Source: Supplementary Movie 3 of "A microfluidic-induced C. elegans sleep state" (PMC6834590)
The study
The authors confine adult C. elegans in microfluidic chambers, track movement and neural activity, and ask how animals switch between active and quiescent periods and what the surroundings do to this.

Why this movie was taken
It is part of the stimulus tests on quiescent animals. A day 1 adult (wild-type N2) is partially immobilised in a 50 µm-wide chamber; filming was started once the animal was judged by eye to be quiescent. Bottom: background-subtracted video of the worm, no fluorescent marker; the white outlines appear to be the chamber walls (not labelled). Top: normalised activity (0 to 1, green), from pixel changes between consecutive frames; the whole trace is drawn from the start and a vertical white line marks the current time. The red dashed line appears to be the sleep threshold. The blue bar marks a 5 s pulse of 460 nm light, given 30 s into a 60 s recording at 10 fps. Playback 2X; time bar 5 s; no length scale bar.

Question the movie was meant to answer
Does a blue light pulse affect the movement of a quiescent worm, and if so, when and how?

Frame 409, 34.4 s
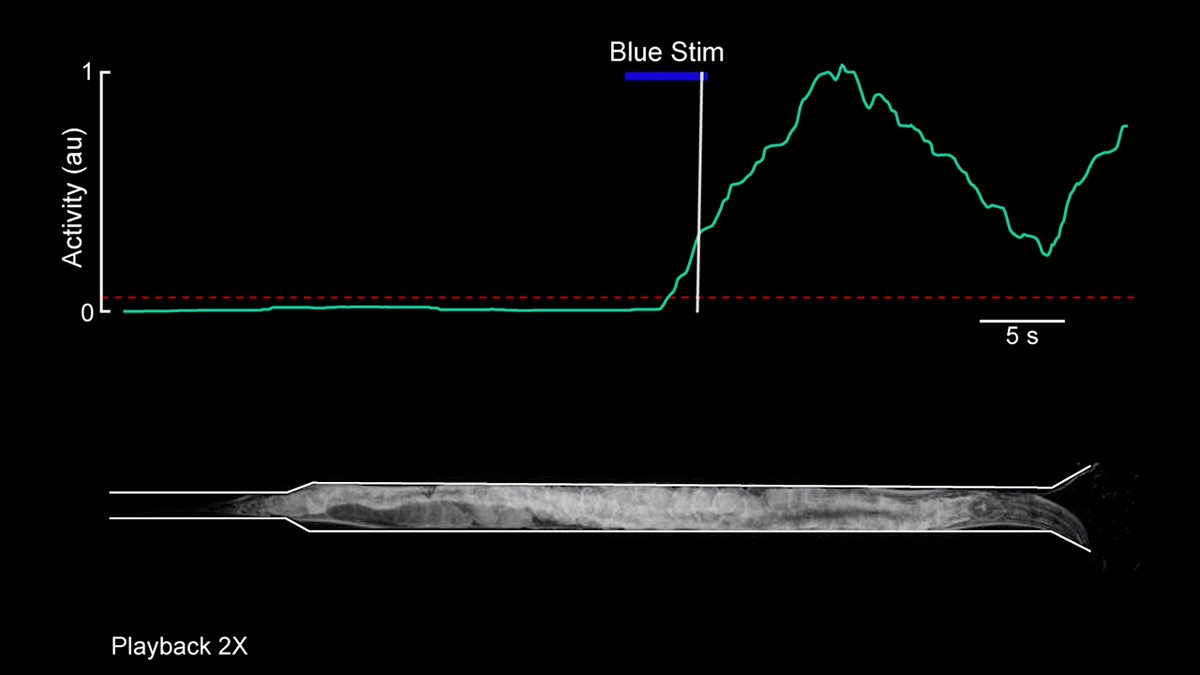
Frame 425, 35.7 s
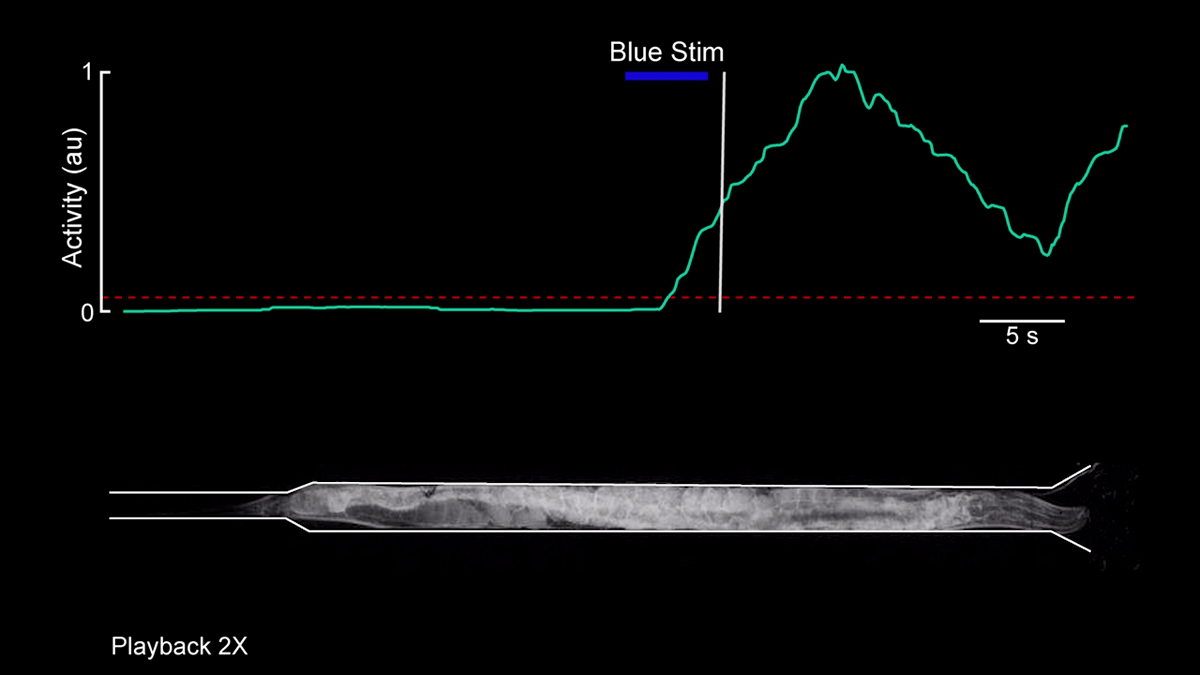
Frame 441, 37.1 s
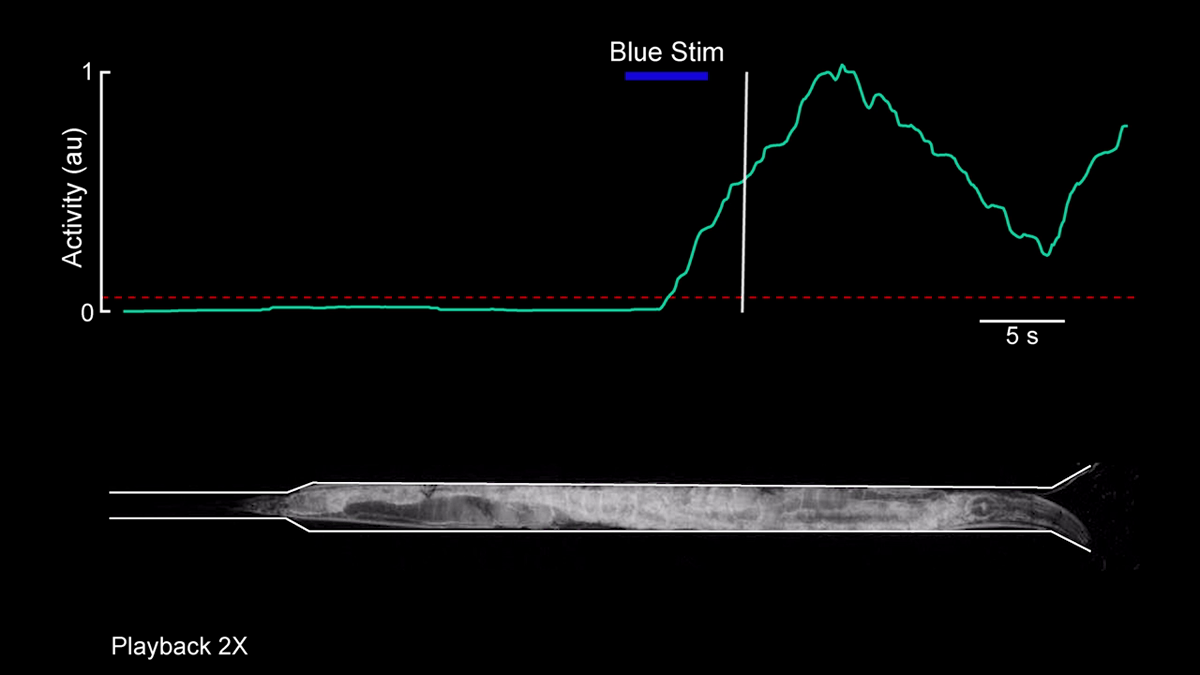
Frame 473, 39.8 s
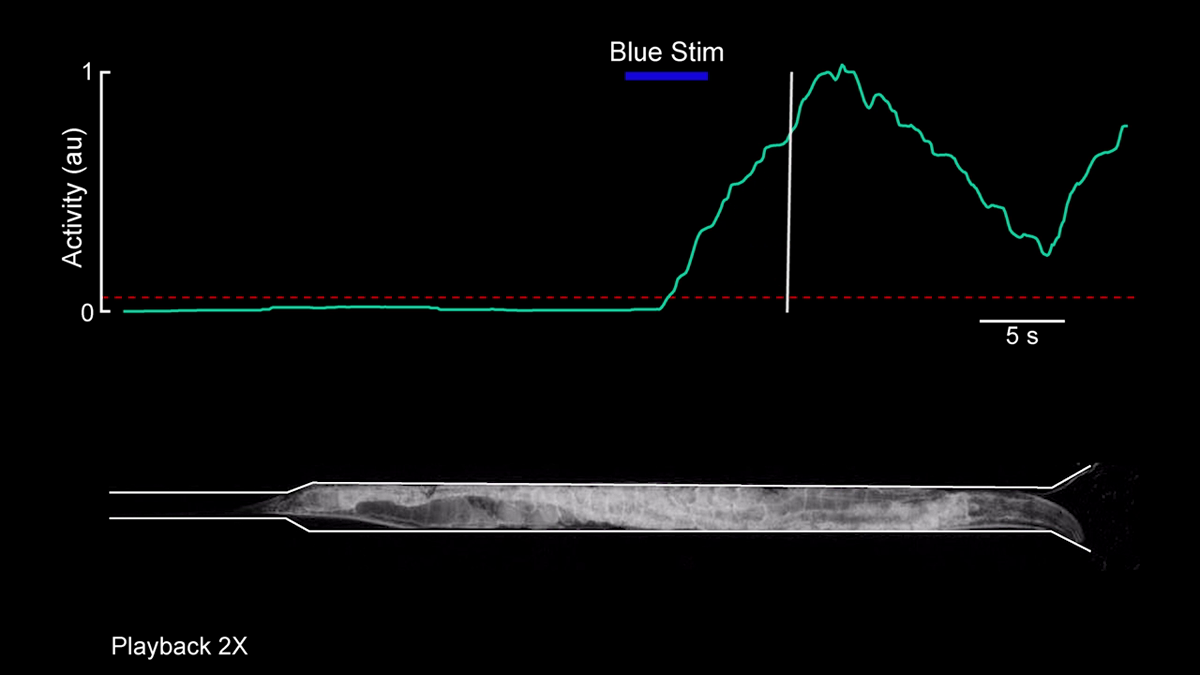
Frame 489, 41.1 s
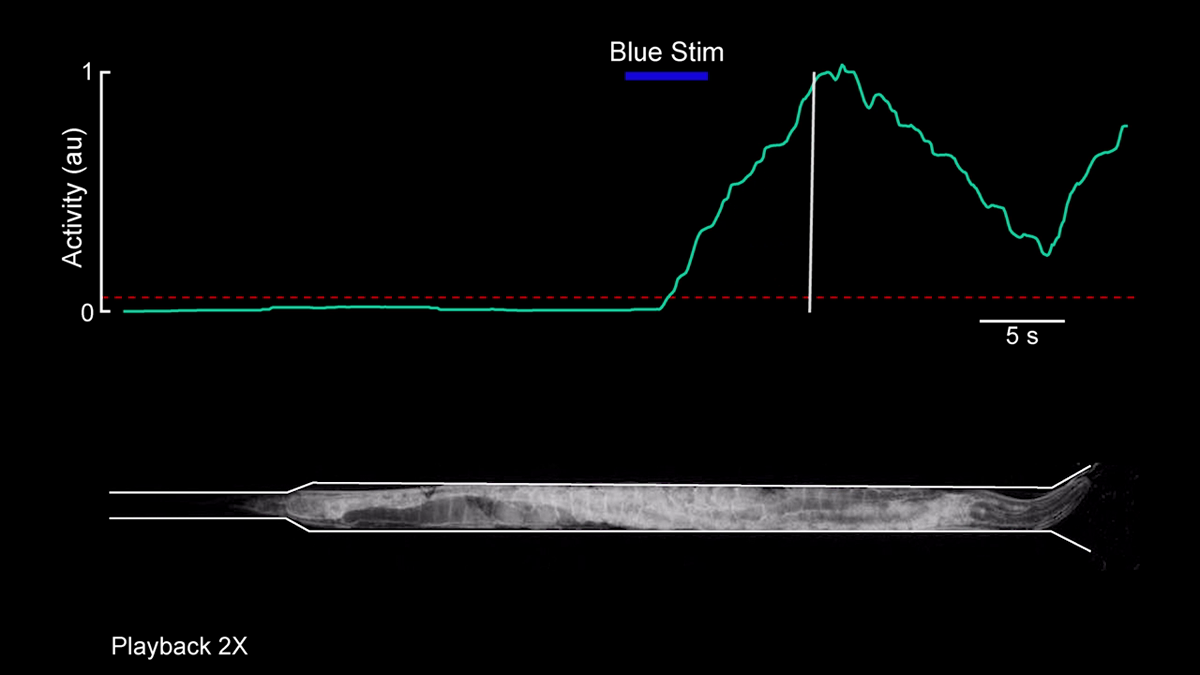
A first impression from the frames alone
The front trunk shortens strongly in a chamber it already fills: where does the volume go?. The posterior and mid-trunk shift headward (notes: about 40 µm by 39.8 s, 50 to 55 µm by 55 s) while the terminal bulb stays near its starting place, so the distance between them falls by about a quarter at its greatest. The shift is held through pauses. The worm's hydrostatic body has nearly constant volume, and the trunk looks wall to wall before the light, so such shortening needs added width or depth, or intestine and gonad sliding forward inside the body wall. The frames show no matching widening in the visible plane. Organ sliding or swelling in depth would make part of the apparent locomotor advance an internal redistribution. Either reading is inference.

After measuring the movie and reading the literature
Front third shortened on waking in two worms
In two of two worms filmed waking in a narrow chamber, the front third became 11 to 17 percent shorter at its greatest while the rest shortened by only about 2 to 5 percent; spare chamber height could hold the displaced volume, but depth was not imaged.

What these movies cannot settle comes first: depth, cuticle, muscle and RIS were not imaged, and arc length was not measured. The claim covers two worms.

The reader's main measurement is largely right. Matching over the preceding quiet period gives zero displacement along nearly all of the trunk. After the light, tail-side organs move about 60 px toward the head, mid-trunk about 50 and the front trunk 20-40, while the terminal bulb ends 0 to 10 px behind its start. Shortening is graded: 2-5% in the rear and middle, 8-10% next, about 30% just behind the bulb, 17% for the front third, less than the quarter claimed. It starts with the front being pulled back.

The volume puzzle is weaker than stated. The neck does not fill the chamber at rest, and the mould is 75 µm high, so the 1.2-fold depth increase needed would fit an assumed 50-60 µm deep worm. Visible widening is small: 0 to 2.6 px at the neck, about none at frame 545 though shortening is already 17%, and none on average over the moving segment.

That leaves organ sliding open as a contributor. The intestine presses up around the bulb, and in Movie 2 widening was about a third of what even swelling predicts, with none at frame 403. Against sliding alone, the thin tail outline advances as far as the neighbouring organs; but wider parts are limited by the funnel, the outline crept during quiescence, and the nose was not tracked.

Movie 2 is the key comparison. With no light pulse, its worm lengthens the front segment at sleep onset and shortens it 11-13% after spontaneous waking, with 3-4% behind. Blue light and contact with both walls are therefore not required. But before sleep the awake front was only 2-6% shorter, so the amount varies, and effort against the chamber is not separated from sleep state.

The source paper, as far as searched, plots activity and nose speed and no body length. The nearest result is that RIS activation lengthens only the anterior third, about 10% (PMC6736843); RIS is reported more active in this sleep. The location and direction fit; the cause is untested.

I judge this a real front-weighted shortening after waking in 2 of 2 worms, probably of the body itself. Cuticle and gut markers with depth imaging, and RIS-defective animals, would decide.

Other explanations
1. Intestine and gonad slide forward inside the body wall, on top of real shortening: about 30%. For: intestine partly surrounds the bulb at frames 545-657; mean in-plane width unchanged; Movie 2 front 700-900 widens 1.4-2.4% for 11% shortening, where even swelling predicts about 6%, and at frame 403 it is 5.5% shorter with no widening. Against: tail outline moves with the organs, and swelling in depth gives the same view. As sole cause: about 10%.
2. Bending or tilt mistaken for shortening: about 15%. A single half wave in depth gives about 4% (my estimate), but the neck visibly bends after waking in both movies, arc length was not measured, and a short kink is not excluded.
3. Tracking or drawing artefact: about 4%. Static marks fooled some point tracks; quiet frames give zero and Movie 3 forward-backward errors are at most 5 px.
4. Blue light acting directly on muscle: about 5%; Movie 2 has no pulse.
5. Locomotion against the chamber, with the tail slot and flare: about 30% as a contributor, and it could explain why size varies among awake frames. Both movies have the slot, so it is not separated from sleep state.
6. Loss of body volume: about 3%, not needed.

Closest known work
Nearest: PMC6736843 (opened, passages): optogenetic RIS activation lengthens the body about 2.5%, only in the anterior third, which lengthens about 10%. Same: anterior-restricted length change tied to a sleep neuron. Different and left as new: seen at natural sleep-wake transitions in a chamber, 11-17% at most, in two worms, with strain mapped along the organs and greatest just behind the pharynx.
PMC4731793 (opened, passages): optogenetic contraction in 60 µm channels cuts projected area about 3%; artificial, whole body.
PMC9315411 (opened): body-length software; GABA-neuron activation lengthens about 3-4%.
PMC11177778 (opened, passages): constant-volume hydrostat model, theory.
PMC4099128 (opening of abstract only): sleep posture.

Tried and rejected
Some point tracks locked onto static wall marks (x=430; dark strip near 590-630) and failed round-trip checks; used only where dense matching agrees. Low-threshold width misread residual background in the neck gap as worm; replaced, and the new edge fails where the neck meets the wall (x=960, frames 609-657). First crops missed the worm. Front brightness fell less than area (0.905 vs 0.833): thickening or tissue inflow, not decisive because brightness is not linear. Static mark at x about 870 in Movie 2 masked; x=920-940 there is the least secure. Movie 2 material width 760-840: 36.8-37.9 px quiet, 38.1-38.3 after waking, 37.2 awake before sleep, so widening is near the noise. Searches on organ sliding and head withdrawal showed nothing close in titles and openings.

